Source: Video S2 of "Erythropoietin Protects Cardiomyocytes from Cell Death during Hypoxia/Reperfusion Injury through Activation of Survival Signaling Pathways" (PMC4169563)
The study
The authors expose H9C2 cells, a myoblast line from embryonic rat heart, to hypoxia followed by reoxygenation as a culture model of ischemia/reperfusion, and test whether pretreatment with erythropoietin (EPO) alters the response.

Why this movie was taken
It is the hypoxia/reoxygenation condition, apparently without EPO; companion movies show untreated control cells and EPO-pretreated cells. Cells were loaded with 4 µM Fluo-4 AM (green, brighter when calcium rises) before hypoxia, kept 8 h in 1% oxygen in medium without serum or glucose, then viewed live by confocal microscopy. The hypoxia medium was replaced with fresh DMEM + 10% serum to reoxygenate the cells. Single green channel, one panel; no separate marker for nuclei or mitochondria. The paper gives a time series of "about 0.2 secs for 15 mins", for hypoxia and again for reperfusion; how this maps onto the 46 frames, and whether the medium change falls within the movie, is unclear. No clock or scale bar is visible in the two frames checked.

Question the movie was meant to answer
Does the level or distribution of the calcium signal within the cells change over the recording, and if so how and when?

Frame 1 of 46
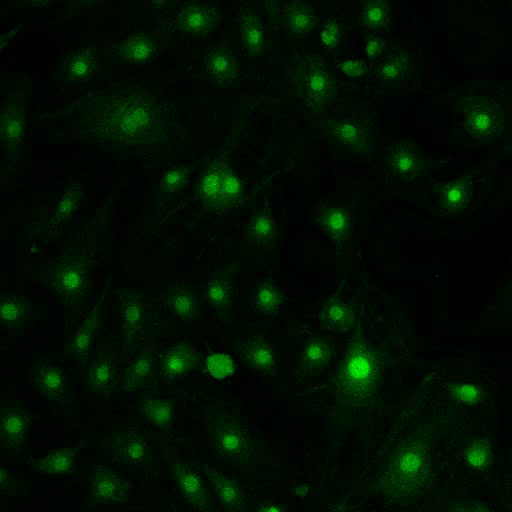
These H9C2 myoblasts normally hold cytosolic calcium near 100 nM, far below the medium, by pumping it out across the plasma membrane and into the sarco/endoplasmic reticulum, while mitochondria buffer surges. The pumps run on ATP, and sodium-calcium exchange depends on the sodium gradient that ATP maintains. Eight hours without oxygen, glucose or serum should have drained that supply and acidified the cells. In cardiac cells generally, restoring oxygen and pH can then drive calcium in through the exchanger, overload mitochondria and open their permeability pore. The movie asks whether calcium rises or shifts compartment here.

At this point most cells are still attached and spread, with thin processes, and they keep Fluo-4 inside, so their membranes are largely intact. Fluo-4 is strongest over a compact, round central region, almost certainly the nucleus, and fades through the cytoplasm; one soma holds two such regions, probably a binucleate cell or two touching cells. Nuclear brightness need not mean higher nuclear calcium, because the dye fluoresces differently there and the cell is thickest there. Cells differ in intensity, through calcium or dye loading. One cell has rounded up, with signal filling its body evenly, and is probably injured or detaching. Whether reoxygenation has begun cannot be told.

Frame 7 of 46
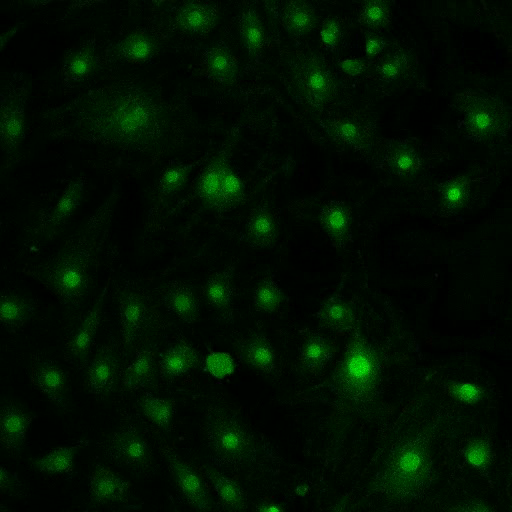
The myoblasts are holding their calcium roughly steady: no cell flashes, no wave passes between neighbours, and Fluo-4 stays strongest over the nuclei and weaker in the cytoplasm. Any slight dimming, for instance in the rounded cell, is shared by many cells and is close to the frame-to-frame flicker, so bleaching or slow dye loss could explain it as easily as falling calcium.

A steady signal means calcium entry and leak are roughly matched by extrusion and uptake at whatever level each cell has reached. It does not show that this level is normal, because Fluo-4 is a single-wavelength dye and gives no absolute concentration. The brightest cell also stays bright, so it is not caught in a brief transient; it probably has sustained high calcium or more dye. The rounded cell keeps its lumpy outline and its dye, so its membrane has not obviously ruptured. No reoxygenation-type surge has appeared yet.

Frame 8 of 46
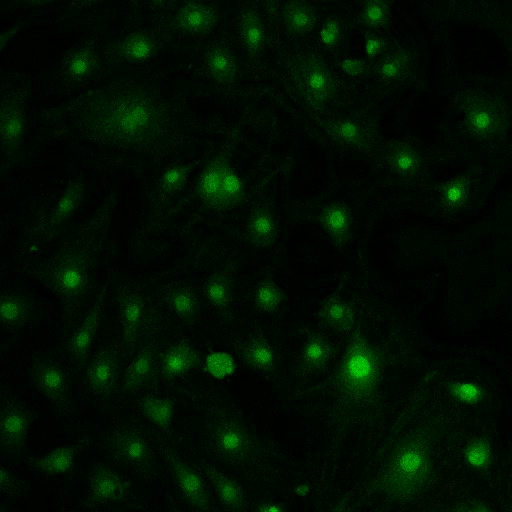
The myoblasts dim slightly but together in this one-frame step: nuclear Fluo-4 drops by about a tenth in most cells, a little more than in the step before. The nucleus-over-cytoplasm pattern is kept in every cell that can be followed, including the brightest one and the soma with two round regions. A loss this uniform in unconnected cells is more likely a small change of focus, medium depth or illumination than calcium being cleared everywhere at once, although bleaching may add to it.

The rounded cell shows its lobed edge a little more clearly. The lobes are probably blebs, where membrane has lifted off a weakened actin cortex, as commonly happens in ATP-depleted or dying cells. A single frame cannot show whether they are growing. The cell still retains dye throughout its body, so its membrane remains closed enough to hold Fluo-4. If reoxygenation has already begun, it has not produced a calcium rise across the population.

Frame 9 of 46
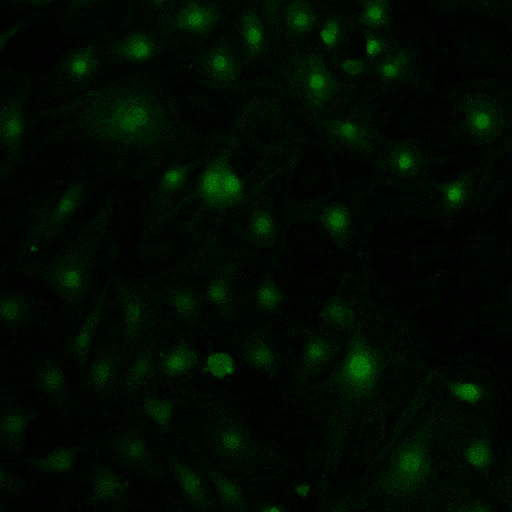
Fluo-4 signal falls abruptly in the spread myoblasts, most clearly in the lower half of the field, where nuclei lose about half their brightness and their edges against the cytoplasm blur. Upper cells dim by only about a fifth. This is the first step far larger than the earlier flicker, and its direction is opposite to a reoxygenation calcium surge.

Calcium extrusion or reuptake could lower the signal, but it would not readily blur nuclear borders in so many separate cells at once, or follow position in the field. A focal plane moving up during the scan, perhaps from disturbance of the dish, explains this better. The rounded, blebbed cell stands taller than its flat neighbours and keeps a crisp outline, as expected if the plane has moved up, yet it too loses about two fifths of its signal, so dye loss or falling calcium in that cell is possible. A medium change could jolt the dish in this way but is not shown. No cell visibly bursts.

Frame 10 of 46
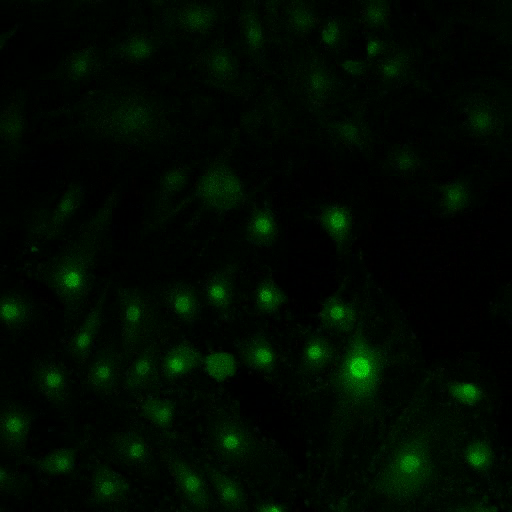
The lower myoblasts did not undergo a lasting calcium fall: their nuclei regain nearly all their Fluo-4 signal and crisp borders within one frame, while the upper cells now fall to less than half and blur together. Calcium clearance or influx would not be expected to follow a nearly straight line across unconnected cells, or to sharpen nuclear edges as it reversed. A focus disturbance lasting about one top-to-bottom scan explains both halves and makes a tilted dish less likely. The two-nucleus soma is only a faint, even body, as expected when its nuclei leave the focal plane.

Two other changes are not explained by regained focus. Below the line, the cell-free gaps lose about two thirds of their faint haze, as if fluorescent medium had been removed or diluted, and tiny round bodies, probably the first blebs, dot the margins of the lower cells. The rounded cell also stays about two fifths dimmer while its neighbours recover, so it is probably losing dye or has shifted. Together with the jolt, this makes a medium exchange the likeliest event, though it is not seen directly, and the recovered cells show no calcium surge.

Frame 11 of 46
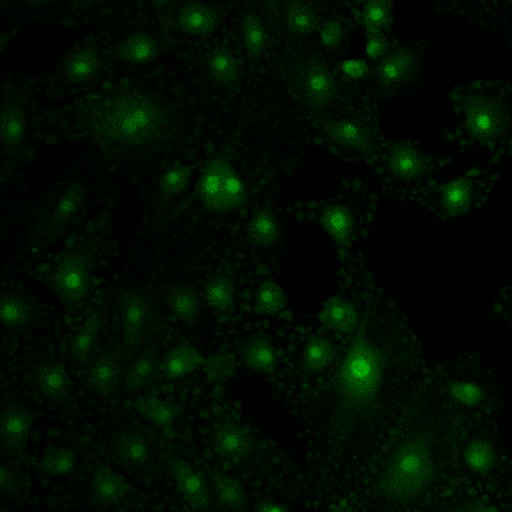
The upper myoblasts regain crisp nuclear Fluo-4 close to its earlier level, including both regions of the two-nucleus soma, so their dimming was also a passing loss of focus rather than calcium clearance. But the cells have not simply returned to their earlier state. Faint round bodies, roughly half a nucleus wide, now crowd the thin outer cytoplasm across the whole field, extending the few seen along lower margins one frame before. The upper cell-free gaps also lose their haze, so the medium has probably been changed everywhere.

The bodies are probably blebs or swollen vesicles containing dye; they look too large and too peripheral for ordinary mitochondria. A sudden medium change could produce them by swelling or by detaching membrane from a weakened cortex, which osmotic shock does in other cells (PMC4395349), though a new focal plane may contribute. They appear beside sharp nuclei, so blur alone is a weak explanation.

The rounded cell, already dimmed, loses more than half of what remained, leaving a faint outline through dye loss, detachment or a shift out of the plane. Nuclear signal shows no population-wide surge; lower nuclei dim by about a fifth.

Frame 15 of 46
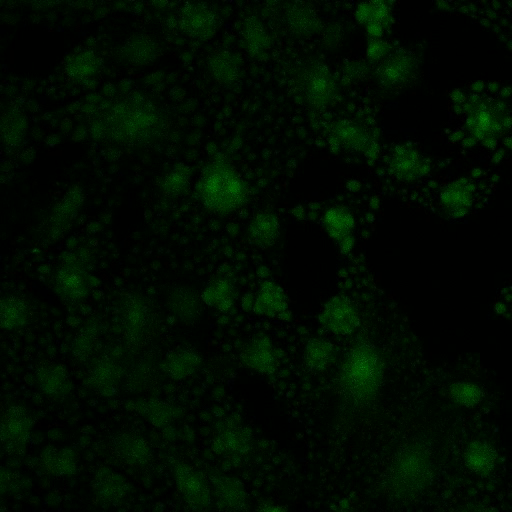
The myoblasts are blebbing progressively, and their Fluo-4 is losing its nuclear concentration. The round peripheral bodies enlarge and brighten in place, mostly over the first two frame steps and then more slowly. Around the cell-free gap, smooth somata become lobed clusters, and the cell at the upper right margin gains a ring of distinct beads. This continued growth favours real blebs over a mere change of focal plane, though upward drift could still exaggerate it.

ATP depletion weakens the attachment of membrane to cortical actin, and water entry or calcium-activated proteases such as calpain could add to this. Cytosol pushed into the blebs would carry dye outward. Nuclei fade steadily, losing about half their signal, through falling calcium, dilution by swelling, dye leakage or defocus, so nuclear signal shows no sustained calcium surge. The two-nucleus soma still keeps both regions. One compact upper cell fades almost completely, and the rounded cell's faint remnant has nearly vanished; dye loss or a move out of the focal plane could explain either, and rupture is not seen. Reoxygenation remains undemonstrated.

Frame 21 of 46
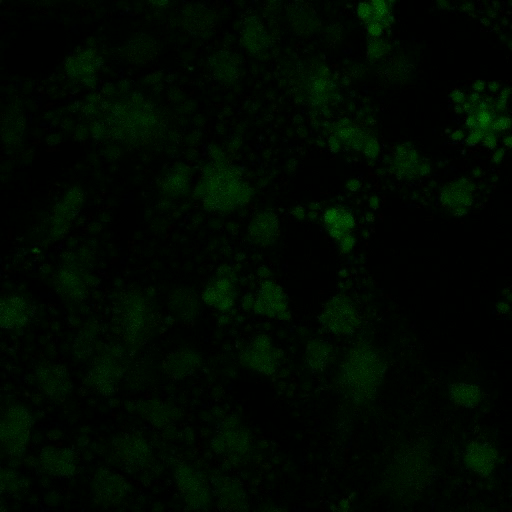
The myoblasts keep losing Fluo-4 signal, gradually and unequally, while their blebs largely stop growing and stay in place. Nuclear contrast fades most: the two-nucleus soma merges into one even, dim body, and the large flat cell below the gap loses its bright centre. A spread cell near the upper gap almost disappears. The beaded cell at the right margin and a lobed cell beside the gap stay bright, with their lobes more clearly separated.

Uniform bleaching alone would not spare particular cells. Dye leaking through damaged membranes, or mixing of nuclear and cytoplasmic contents, could explain the losses, and cells that stay bright probably still retain dye, high calcium or both. Falling calcium is also possible, but recovered pumping seems less likely in cells that remain blebbed. Upward focal drift could favour taller, lobed cells over flat nuclei. No calcium surge or wave appears; the dimming cannot be read as restored calcium balance.

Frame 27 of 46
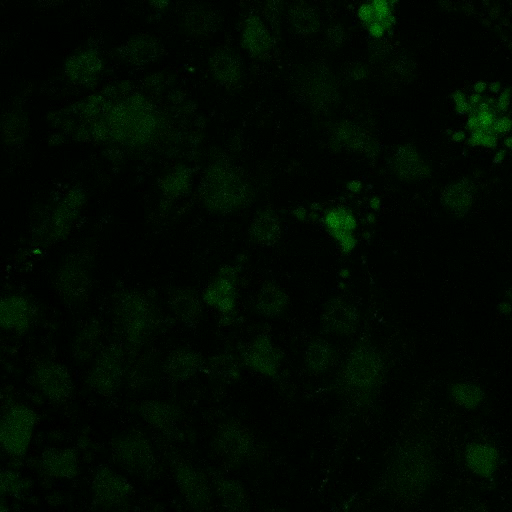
The myoblast population is splitting into cells that lose cytosolic Fluo-4 and a few that keep it. Peripheral blebs fade at first gradually, then most of the small ones in the upper field vanish within one frame step around the middle of the interval, and the two-nucleus soma loses its lobed outline to become a faint disc. Many cells now show a nucleus no brighter than, or dimmer than, the surrounding cytoplasm, reversing the original nuclear concentration.

Loss of soluble dye from nucleus, cytosol and blebs, with dye trapped in perinuclear organelles lingering, fits the hollow nuclei. Yet blebs disappearing together from unconnected cells, as fine threads, probably substrate-level processes, come into view, also suggest that the focal plane stepped down toward the substrate.

The gap cell and the beaded right-margin cell keep sharp, bright blebs, so they probably still hold cytosolic dye. Their late brightening is not a calcium rise: the whole field, including cell-free areas and image grain, brightens by about half across straight scan lines, as when detector gain or laser power is raised. The true dye loss is therefore larger than it looks.

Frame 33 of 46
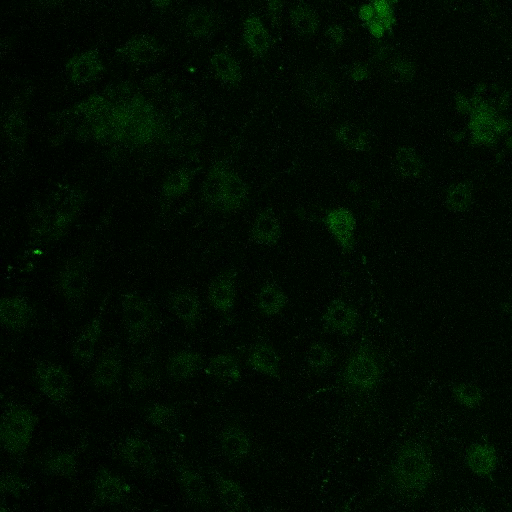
The last dye-retaining myoblasts are now losing cytosolic Fluo-4, and the population is converging on a hollow-nucleus pattern. The gap cell and the beaded right-margin cell each lose about half their signal over the second half of the interval: the gap cell's blebs fade in place first, leaving a smooth soma with a dimmer centre, while the beaded cell's lobes dim steadily over the last three steps but remain recognisable. The lobed cluster at the upper edge holds its signal longest.

A brightening early in the interval is not a calcium surge. It enters from a scan line, raises every cell by about half together with the grain, and roughly doubles the haze in cell-free areas, so detector gain or laser power was probably raised.

Blebs that fade without visibly shrinking fit loss of their dye, although a lower optical slice, suggested by clearer substrate-level processes, could also hide them. The remaining grainy perinuclear rings probably mark dye trapped in mitochondria or endoplasmic reticulum, so they do not by themselves show calcium moving into those organelles. The two-nucleus soma now appears to contain two dim centres, so its nuclei probably never merged.

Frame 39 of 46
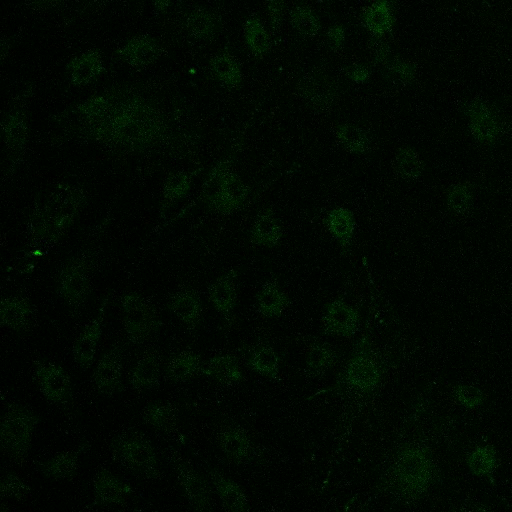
The last holdout myoblasts give up their cytosolic Fluo-4, so nearly every cell now shows the dim-nucleus, perinuclear-ring pattern. The beaded right-margin cell loses its remaining lobes over the first half of the interval and becomes a faint, hollow soma. The gap cell's nucleus hollows out over the same steps while its tapering end fades. The lobed cluster at the upper edge goes later, leaving a ringed body.

Cells that were already hollow lose about a quarter of their ring signal against about half in the late ones, so the loss is not uniform bleaching. This supports soluble dye leaving each cell at a different time, by slow leakage, membrane failure or export, while dye in mitochondria or endoplasmic reticulum stays behind. Calcium falling only in the cytosol and nucleus could look similar, and substrate-level processes have sharpened further, so a lower optical slice may hide some blebs. The residual rings do not brighten, so organelle calcium loading is not shown, and no calcium surge appears.

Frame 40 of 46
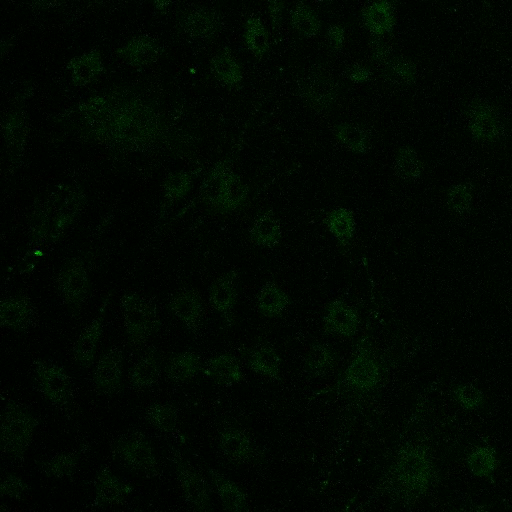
The myoblasts keep the same pattern over this single step. Nearly every cell retains its dim nucleus and grainy perinuclear ring, and the somata stay in place. Ring signal slips by about 4%, in line with the slow decline of the preceding frames. The haze in cell-free areas declines too, so bleaching or an instrument change may account for it and it is not evidence of calcium being cleared. The remaining Fluo-4 is probably held in mitochondria or endoplasmic reticulum.

Membrane failure is only one explanation for the hollow cells. Medium calcium is millimolar, far above what saturates Fluo-4, so a torn membrane should brighten the dye before it escapes, yet no such flash was seen as cells hollowed out. It could have been missed between frames, but slow leakage, export by organic anion transporters, falling cytosolic calcium or a lower optical slice remain possible. With so little dye left in nucleus and cytosol, a calcium rise there could now go undetected, so the absence of a surge at this stage is weak evidence.

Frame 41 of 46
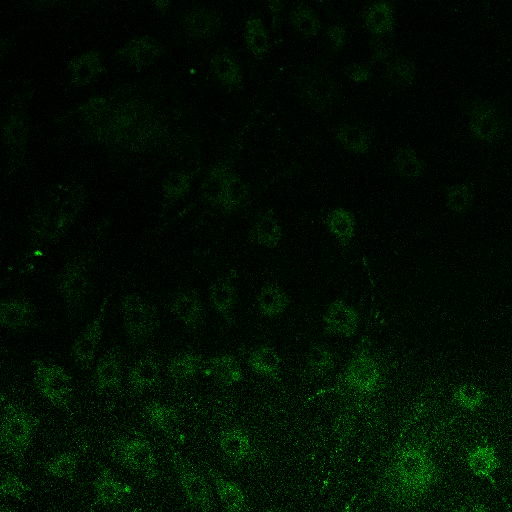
The myoblasts probably have not raised their calcium here, although Fluo-4 brightens strongly in the lower third of the field. The rise grows toward the bottom edge and includes the cell-free spaces and their grain, while the upper cells are unchanged. A calcium wave would light up cells rather than the gaps between them. Added medium fluorescence or room light could raise the gaps, but would not readily amplify the rings as well. Detector gain or laser power turned up during a top-to-bottom scan explains all of this best.

The stronger signal makes the existing distribution easier to see: the lower cells keep dim nuclei within grainy perinuclear rings, and some processes stand out. Dye therefore still sits mainly around the nucleus, probably in mitochondria or endoplasmic reticulum, with no sign of calcium refilling the nuclei. A smaller real rise could be hidden under the gain change, so brightness after this point cannot be compared directly with earlier frames.

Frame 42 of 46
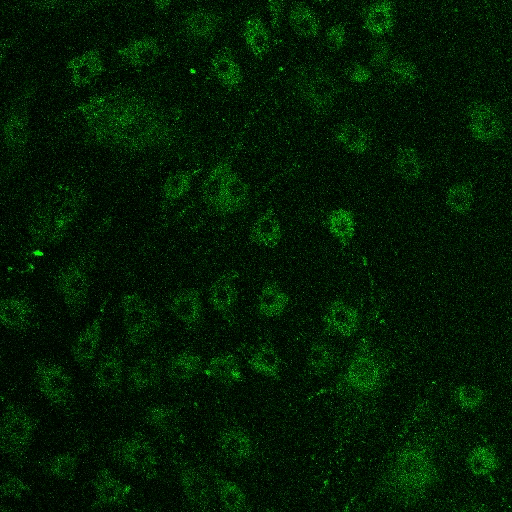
The myoblasts' calcium has probably not changed, even though Fluo-4 now brightens across the upper two-thirds of the field. Cell-free spaces brighten three- to fourfold along with the cells, while the lowest cells hold the level they reached one frame ago, evening out the field. This supports a detector gain or laser adjustment made during the last scan and kept since; a calcium wave sweeping through unconnected cells would not light the gaps between them.

With more signal, upper cells that looked nearly empty prove to be still attached and holding dye in perinuclear rings, probably in mitochondria or endoplasmic reticulum. Dim dye therefore did not mean lost cells. The two-nucleus soma shows two separate dark centres, confirming that its nuclei stayed distinct. The broad lower-right cell also has a dim nucleus inside a ragged ring, so it follows the others; only the large flat upper-left cell looks diffuse through the grain, perhaps because it is thin or lies at a different optical slice. Nuclei have not refilled, so no redistribution is visible.

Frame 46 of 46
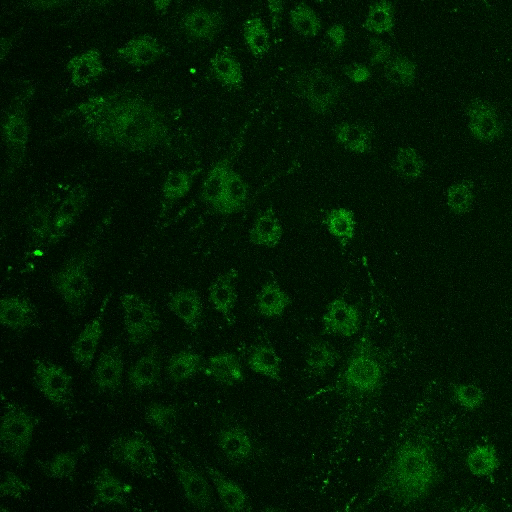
The myoblasts end the recording with Fluo-4 still held around the nucleus and no calcium surge or return of signal to the nuclei. Ring shapes, cell positions and relative brightness hold steady. The image grain drops by about half during one scan and stays low, so a change in acquisition, perhaps averaging or slower scanning, explains the clearer view.

With that clarity, a dim nucleus can also be made out in the large flat upper-left cell. The cell that was brightest at the start differs, with a thin bright rim around a nucleus that still carries signal, probably dye in the nuclear envelope and adjoining endoplasmic reticulum. Fixed beads along the thin processes could be mitochondria or dye-filled vesicles.

Over the whole movie, the signal moved from nucleus-dominated to perinuclear, at a different time in each cell, after blebbing. Loss of soluble dye leaving trapped organelle dye fits best; falling cytosolic calcium or an optical-slice shift cannot be excluded. Calcium overload is not shown, and a medium change, the probable start of reoxygenation, is supported only indirectly by the jolt and the loss of haze between cells just before blebbing.

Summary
Healthy H9C2 myoblasts keep cytosolic calcium low with ATP-dependent pumps and sodium-calcium exchange, which hypoxia without glucose should weaken. No clock is visible, so times are frame numbers. In frames 1–8 the cells held a nucleus-dominated Fluo-4 signal that dimmed only slightly. Frames 9–10 caught a brief focus disturbance rather than calcium clearance. Partway through the scan of frame 10 the haze in cell-free gaps dropped by about two thirds and stayed low until frame 24, and the first round bodies, probably blebs, appeared on lower cell margins. Medium was therefore probably exchanged then. Blebs covered the field by frame 11, grew mostly to frame 13 and largely stopped by frame 21. Nuclear signal fell to about a sixth of its frame 8 value by frame 24. From about frames 24–25 to 39, cells came to show a dim nucleus and a grainy perinuclear ring, probably dye in mitochondria or endoplasmic reticulum. Brightenings at frames 25–26, 29–30 and 41–42 also lit cell-free areas and followed scan lines, so they were probably acquisition changes. By frame 46 most cells remained attached. A ringed body lies where the rounded cell had been, and the faded compact upper cells are visible again, so rupture of these cells is not shown.

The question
The movie answers it partly. The distribution of Fluo-4 clearly changes, from bright nuclei (frames 1–8), through dye-filled blebs (10–24, later in a few cells), to perinuclear rings around dim nuclei (about 25–46). Signal within cells also falls, unequally, between frames 11 and 40, and by more than it appears, because the display was brightened about one and a half times at each of frames 25–26 and 29–30. Brightness is directly comparable only up to frame 24. The untreated control movie loses only about 13% of its mean signal over 116 frames and shows no such field-wide blebbing, so the change here is not ordinary bleaching, if settings were similar. Whether calcium itself falls is unresolved, because dye loss and a shifted optical slice could contribute. No calcium surge or wave is seen, but a brief one could fall between frames or in the focus disturbance, and a late one could be missed in dye-poor cells. If the medium change at frame 10 was reoxygenation, blebbing and signal loss followed it; the movie does not prove this.

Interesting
1. Many cells bleb almost together, as the haze between cells disappears. A medium change may have triggered osmotic swelling or cortical failure. I am fairly confident of the blebs, less so of the trigger. In the EPO movie, recorded during reperfusion, signal instead about doubles across frames 4–5, stays high, and no comparable blebs appear; cell-free areas also double there, so a gain change is not excluded. Test: log the exchange, compare osmolarity-matched and sham exchanges, and image membrane and actin.

2. Cells lose soluble dye at different times, and the gap cell, the beaded right-margin cell and the upper-edge cluster hold it longest, without a bright flash first. This could reflect differences in membrane permeability or dye export rather than rupture. Confidence is moderate, because many small blebs vanish together near frame 25, which suggests a focus step as well. Test: propidium iodide, a calcium-insensitive cytosolic dye, probenecid to block export, and faster z-stacks.

3. The remaining dye sits in perinuclear rings, with beads along processes and, in one large cell that was initially the brightest, a rim around the nucleus. It may be trapped in organelles, including the nuclear envelope. I am confident of the pattern, less so of the compartment. Test: mitochondrial and endoplasmic reticulum markers, then targeted ratiometric calcium sensors to distinguish trapped dye from calcium loading.

